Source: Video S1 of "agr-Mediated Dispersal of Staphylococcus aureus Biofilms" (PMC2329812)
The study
The authors grow biofilms of the bacterium Staphylococcus aureus in flow cells and test what the agr quorum-sensing system, which responds to secreted autoinducing peptides (AIPs), does in them.

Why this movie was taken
It is the time course for the test of adding purified AIP to an established biofilm. Strain SH1000 (agr type I) carrying plasmid pAH9 (strain AH500, from the matching figure) makes red fluorescent protein (mCherry) constitutively from the sarA promoter, so red marks the bacteria; it does not report agr activity. The biofilm was grown for 2 days under continuous flow in 2% TSB plus 0.2% glucose, then AIP-I, the type made by this strain, was added to the medium (50 nM final). The matching figure follows it for 2 more days. Single panel: 3D reconstruction of a confocal z series in a grid box, with x, y and z arrows; the printed label gives 1 unit = 10.8 µm. No clock is shown; frame interval and exact start relative to AIP addition are not stated.

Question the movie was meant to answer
Does the amount or arrangement of an established biofilm change over time after AIP-I is added, and if so, how and where?

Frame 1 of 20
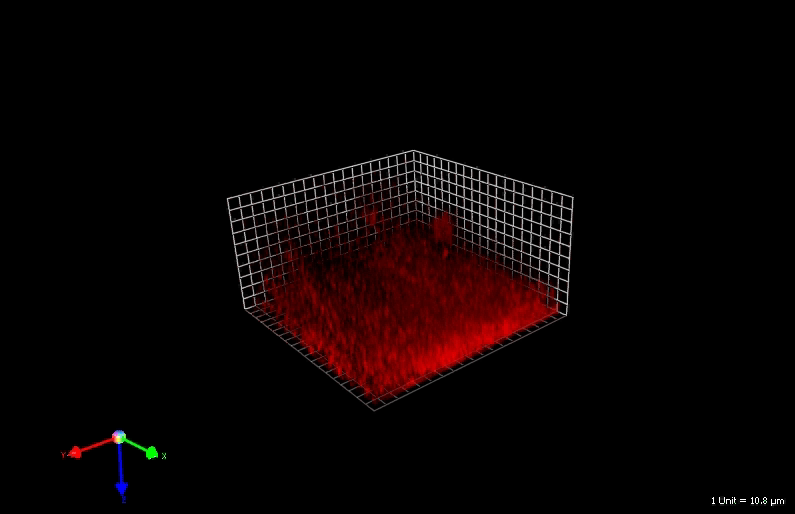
The bacteria have settled into an established biofilm: *S. aureus* cells carpet nearly the whole imaged surface, with constitutive mCherry marking cells whatever their agr state. The carpet is uneven. Signal is densest along one edge of the field, thinner and patchier across the interior, and a few isolated clumps stand well above the layer toward the far side, perhaps cell towers or loosely held aggregates. The vertical streaking is probably axial blur, so layer thickness is only approximate.

In such biofilms, surface adhesins and a matrix of proteins, extracellular DNA and, in some strains, polysaccharide hold the cells together, while flow brings nutrients and carries away loose cells and secreted signal. Known agr circuitry works by feedback: AgrB processes AgrD into AIP, which activates the sensor kinase AgrC. AgrC phosphorylates AgrA, which boosts the agr operon and RNAIII, raising secreted proteases and toxins and lowering several surface proteins. Glucose, through acidification, is known to dampen agr, so this biofilm probably began with low agr activity.

Adding AIP-I tests whether cells already embedded can still respond, and whether that changes their attachment. This single frame shows a largely intact biofilm, but cannot show whether a response has begun.

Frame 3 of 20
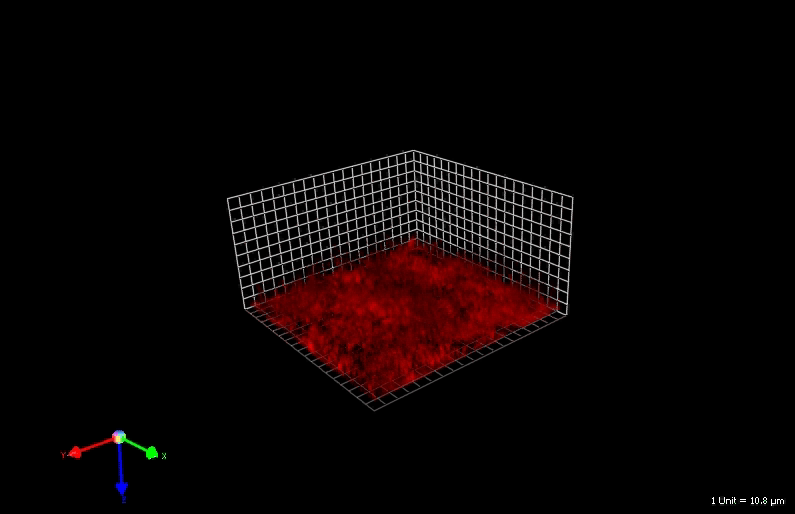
The biofilm has lost its tall upper signal, leaving a low layer that is flatter and more even than before. The change falls between two successive time points after a steady start. Signal reached roughly four to five grid units up the far corner (about 50 µm, blur included) and now reaches one to two; the raised clumps are gone and the dense bank along the high-x edge has fallen by about 40%. Yet the thin low-x interior has become brighter, so total signal drops only modestly. mCherry is stable and made constitutively, so the missing clumps are not explained by a promoter switching off.

One reading is that cell-to-cell cohesion failed and flow swept off the upper cells while basal cells kept their hold; agr-induced proteases or ordinary sloughing could both do this. Collapse onto the surface is another guess. But the fine pattern is replaced almost completely, so a change of field, focus or z-sampling may account for part of the step. Further loss would favour sustained dispersal; regrowth would favour a single sloughing event.

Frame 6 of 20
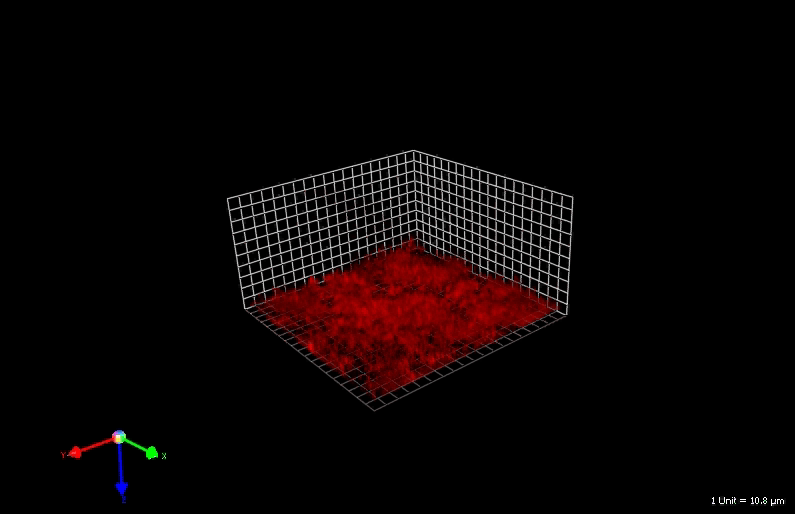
The biofilm is not simply continuing to shrink: its cells hold a low carpet whose interior brightens by about a quarter, while cover near the near corner thins by about a fifth and small openings appear there. The central gain comes first, mostly in one step, and then levels off. In that same step a faint plume of signal rises above the far corner and is gone by the next time point, perhaps loose cells lifting off. Patches keep their positions over this interval, so the same field is being followed and many basal cells remain anchored.

The brighter centre could mean surviving cells are dividing where flow supplies nutrients, or drifting cells are reattaching. More mCherry per cell is also possible, since its chromophore needs oxygen to mature. But a one-step gain could equally come from a small change in focal depth, so it is weak evidence for regrowth. The openings suggest local detachment, perhaps where agr-induced proteases have weakened cohesion, though ordinary shear could do the same. So far the carpet gives no clear case for steady, uniform dispersal, without excluding a slower, patchy response to AIP-I.

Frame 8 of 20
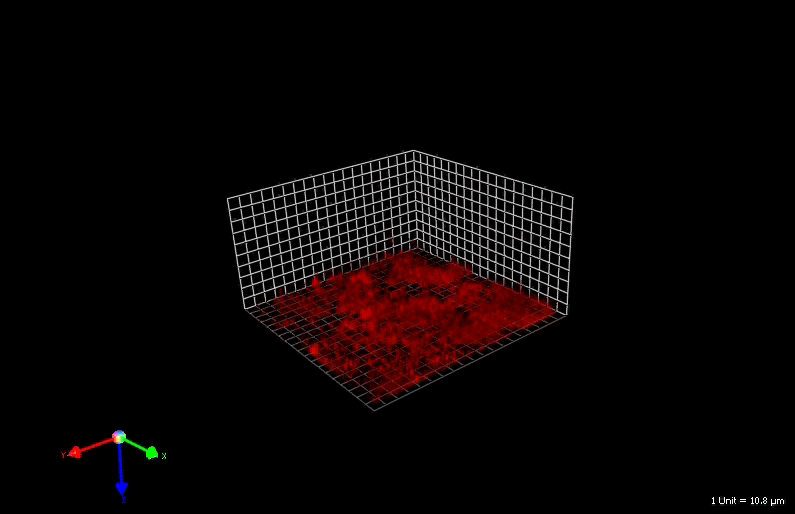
The biofilm is opening up, though it is still one largely connected carpet. Its middle and far interior thin first. Then, in the last step, gaps open abruptly along the high-y margin, where about a third of the signal goes, while cover at the high-x corner barely changes and a far patch holds on. Several bright clusters stay in place and bright as their neighbours vanish, which points to cells detaching or lysing locally rather than a shift of field or general dimming of mCherry. Some very thin cover may fall below the display threshold.

Loss concentrated at weak spots fits matrix failure: once a gap opens, its edges are exposed to flow. Agr-induced proteases, or the surfactant peptides (phenol-soluble modulins) that AgrA switches on directly (PMC4244807), could drive this. Surviving patches may have lower agr activity or stronger attachment, but this marker cannot tell. Ordinary sloughing remains possible without an untreated biofilm. The brighter interior seen earlier has returned to its previous level, so renewed loss now strengthens the case for progressive, patchy dispersal.

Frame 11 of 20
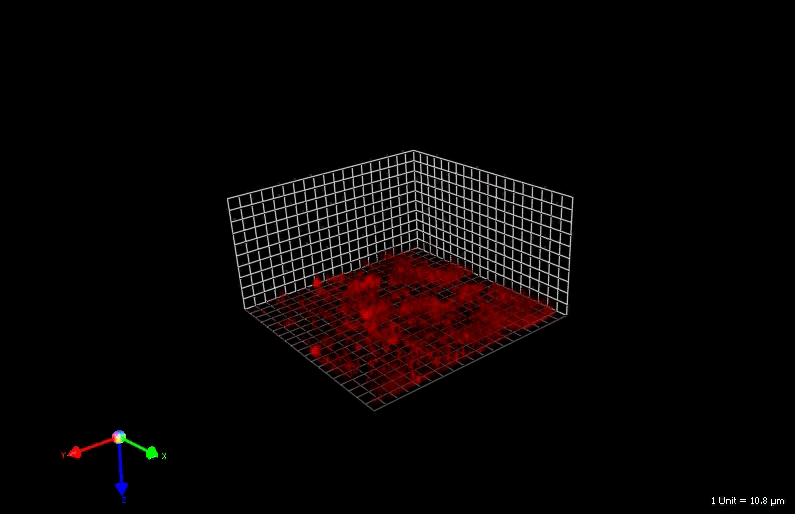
The biofilm keeps eroding as the weaker cover between its denser patches thins. Cells disappear mainly along the high-y margin, where over a third of the remaining signal goes, and from the sparse ground toward the near corner; the gap between the central band and the far patch opens a little further. The loss is uneven in time: small at first, largest in the middle step, and slight in the last. The dense cover has now split into separate patches, but thin cover still links most of them.

Compact clusters at the high-y margin, in the centre and toward the low-x side stay in place and bright, which argues against uniform mCherry bleaching. The scattered thinning suggests that cells or little groups are being released, rather than a large sheet tearing away. That would suit gradual matrix digestion by agr-controlled proteases, though shear or lysis could also contribute. The surviving clusters may have more matrix, or an acidic interior that dampens agr; both are guesses, since mCherry does not report agr activity.

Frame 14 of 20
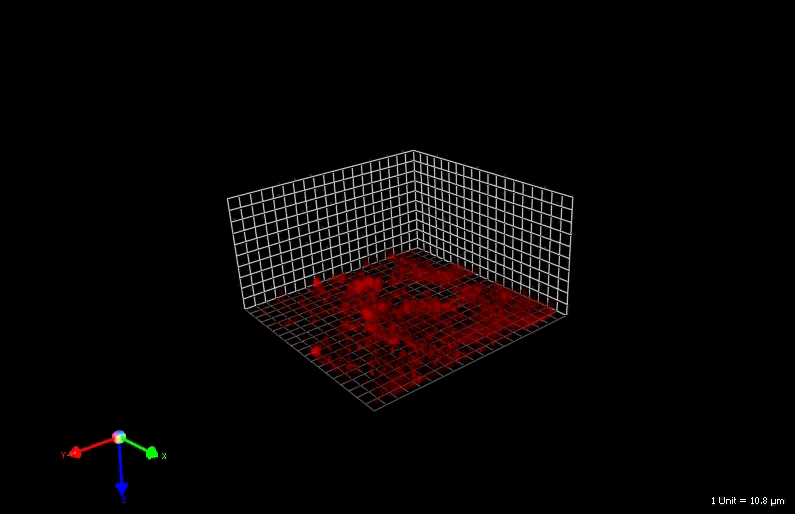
The biofilm shows only a small net loss of cells, about a tenth of its signal, mostly from thin cover along the high-y margin and in the gap between the central band and the far patch. The far patch, the high-x cover and the thinner cover joining the central cluster to its bright neighbour toward the low-x side are nearly unchanged. Signal dips across almost the whole layer and then returns in one step with the same pattern, which is more likely a focus or detection change than cells leaving and reattaching, so I count only the losses that remain.

The apparent slowdown depends on how far that rebound can be trusted, so it is tentative. If real, the easily released cells have mostly left while better-anchored ones remain. Continued agr-driven proteolysis could be nibbling at weak links, but ordinary shear would do so too. The survivors may hold more protease-resistant matrix or respond less to AIP-I; mCherry cannot distinguish these.

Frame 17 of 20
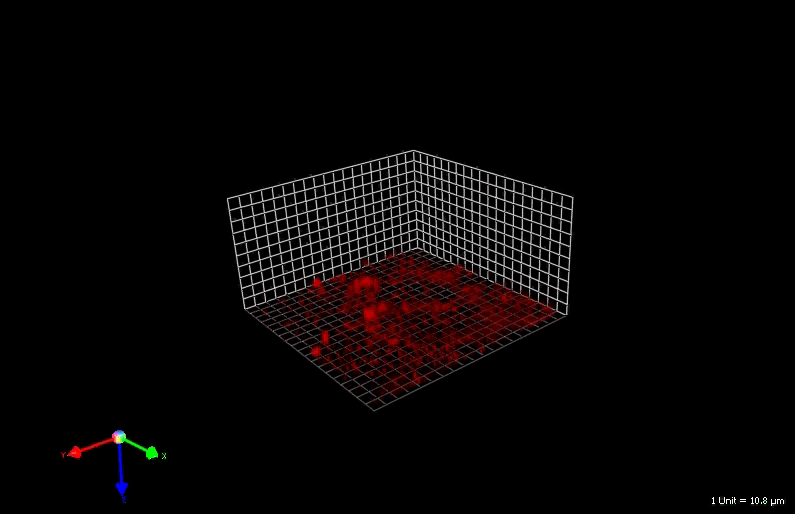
The biofilm is losing more cells again, and the loss now reaches cover that had held until now. The central band becomes a chain of clumps, the far patch thins by about a quarter, the broad high-x cover fades though it still coats the surface, and much of the near corner is bare. Signal drops, partly returns and drops again, so detection still fluctuates, but the net loss is more than a quarter. The slowdown I described was therefore not a stable endpoint, and may have been partly a bright time point.

The central cluster and its neighbour toward the low-x side stay in place and bright while the cells around them thin, which fits detachment or lysis of weakly held cells better than general mCherry dimming. Continued agr-driven proteolysis could be loosening basal attachment as well as cohesion, though shear remains an alternative.

A compact clump appears abruptly beside the high-y margin cluster in the last step. It is probably a drifting aggregate that has lodged there, since its neighbours show no matching growth, but a single time point cannot show whether it has attached.

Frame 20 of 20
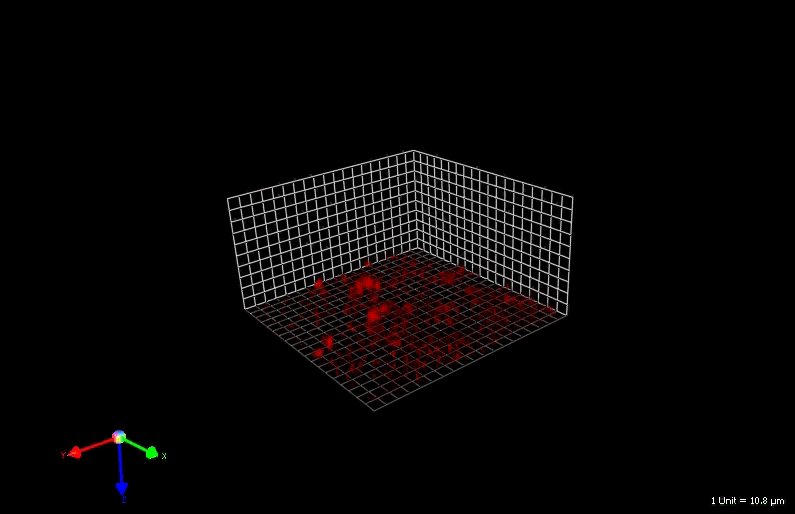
The biofilm ends as scattered, anchored clusters on a mostly bare surface, after losing over 40% of its remaining signal in three steady steps. Thin layers at the high-x and near corners fade progressively, the central band shrinks to small clumps, the far patch breaks up, and cover between the central cluster and its low-x neighbour falls away. The central cluster is trimmed at its edges, so even a well-anchored group is shedding cells, while the low-x cluster keeps nearly its full size. This uneven loss fits detachment or lysis better than uniform mCherry dimming, although the faintest cover may have dropped below detection.

The clump that appeared beside the high-y margin cluster has stayed, supporting my guess that it lodged there and attached.

Overall, after AIP-I addition the carpet was dismantled patchily, without lasting regrowth. That fits embedded cells switching on agr and secreting proteases that loosen the matrix, with flow carrying cells away. Attributing it to agr would need an untreated biofilm, an agr mutant given AIP-I and an agr reporter; protease inhibition would test the mechanism.

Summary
*S. aureus* biofilm cells are held to the surface and each other by adhesins and matrix, while flow removes whatever loosens. In known agr circuitry, AIP activates AgrC and AgrA, raising secreted proteases and surfactant peptides (phenol-soluble modulins) that can weaken this hold; how much proteases matter differs between strains (PMC4244807). Here constitutive mCherry shows where cells remain, not whether agr is on.

The biofilm begins as an uneven carpet with raised clumps (frame 1). By frame 3 the tall signal and clumps are gone, but the thin interior has brightened and the fine pattern is replaced, so changed z-sampling, focus or field may account for part of this step. A low basal carpet remains at frame 6; its brighter centre is weak evidence of regrowth. Gaps open abruptly along the high-y margin by frame 8, and by frame 11 the dense cover has split into patches still linked by thin cover. Loss seems to slow around frame 14, though detection fluctuates there, then spreads into previously stable cover and leaves scattered clusters at frame 20. Cells most likely detached, perhaps helped by agr-driven matrix breakdown, but lysis or ordinary shear could contribute. Elapsed hours cannot be assigned because the frame interval is unstated.

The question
Yes: the established biofilm loses most of its visible mCherry-marked cells, ending with about a fifth of its starting projected signal, and changes from a carpet to scattered clusters. Projected signal is only a rough guide to cell number. The movie answers this clearly for this field, but does not show that AIP-I caused it. The upper bulk goes first (frames 1 to 3, with the imaging caveat). Basal cover then opens, especially along the high-y margin and between the central band and far patch (6 to 11). Finally, the high-x and near-corner cover thins (14 to 20). Fixed patches show that one field is followed from frame 3 onward, and clusters that stay bright argue against uniform dimming from frame 8. Exact AIP timing, an untreated biofilm and an agr mutant are missing, so cause remains open.

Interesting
A central cluster, one toward the low-x side and one at the high-y margin persist while neighbouring cells disappear (frames 11 to 20); the low-x cluster hardly shrinks. They may have tougher matrix or weaker agr activity, since agr is known to be bimodal, splitting cells into active and inactive subpopulations (PMC10482373). Persistence is clear; the cause is a guess. An agr reporter with matrix and viability stains, followed by protease or DNase treatment, would test it.

Loss seems to come in stages: upper bulk, weak basal cover, then previously stable cover. Cohesion may fail before surface attachment, or outer cells may meet AIP and shear first. I am moderately confident in the later stages, less so in the first. Timed imaging with fixed z settings, varied flow and protease inhibition would separate these.

A compact clump appears abruptly at the high-y margin by frame 17 and remains at frame 20. It may be a released aggregate that reattached, so dispersal could seed new sites. Persistence is fairly clear, its origin uncertain. Faster imaging with differently labelled upstream and local cells would reveal arrival versus growth.

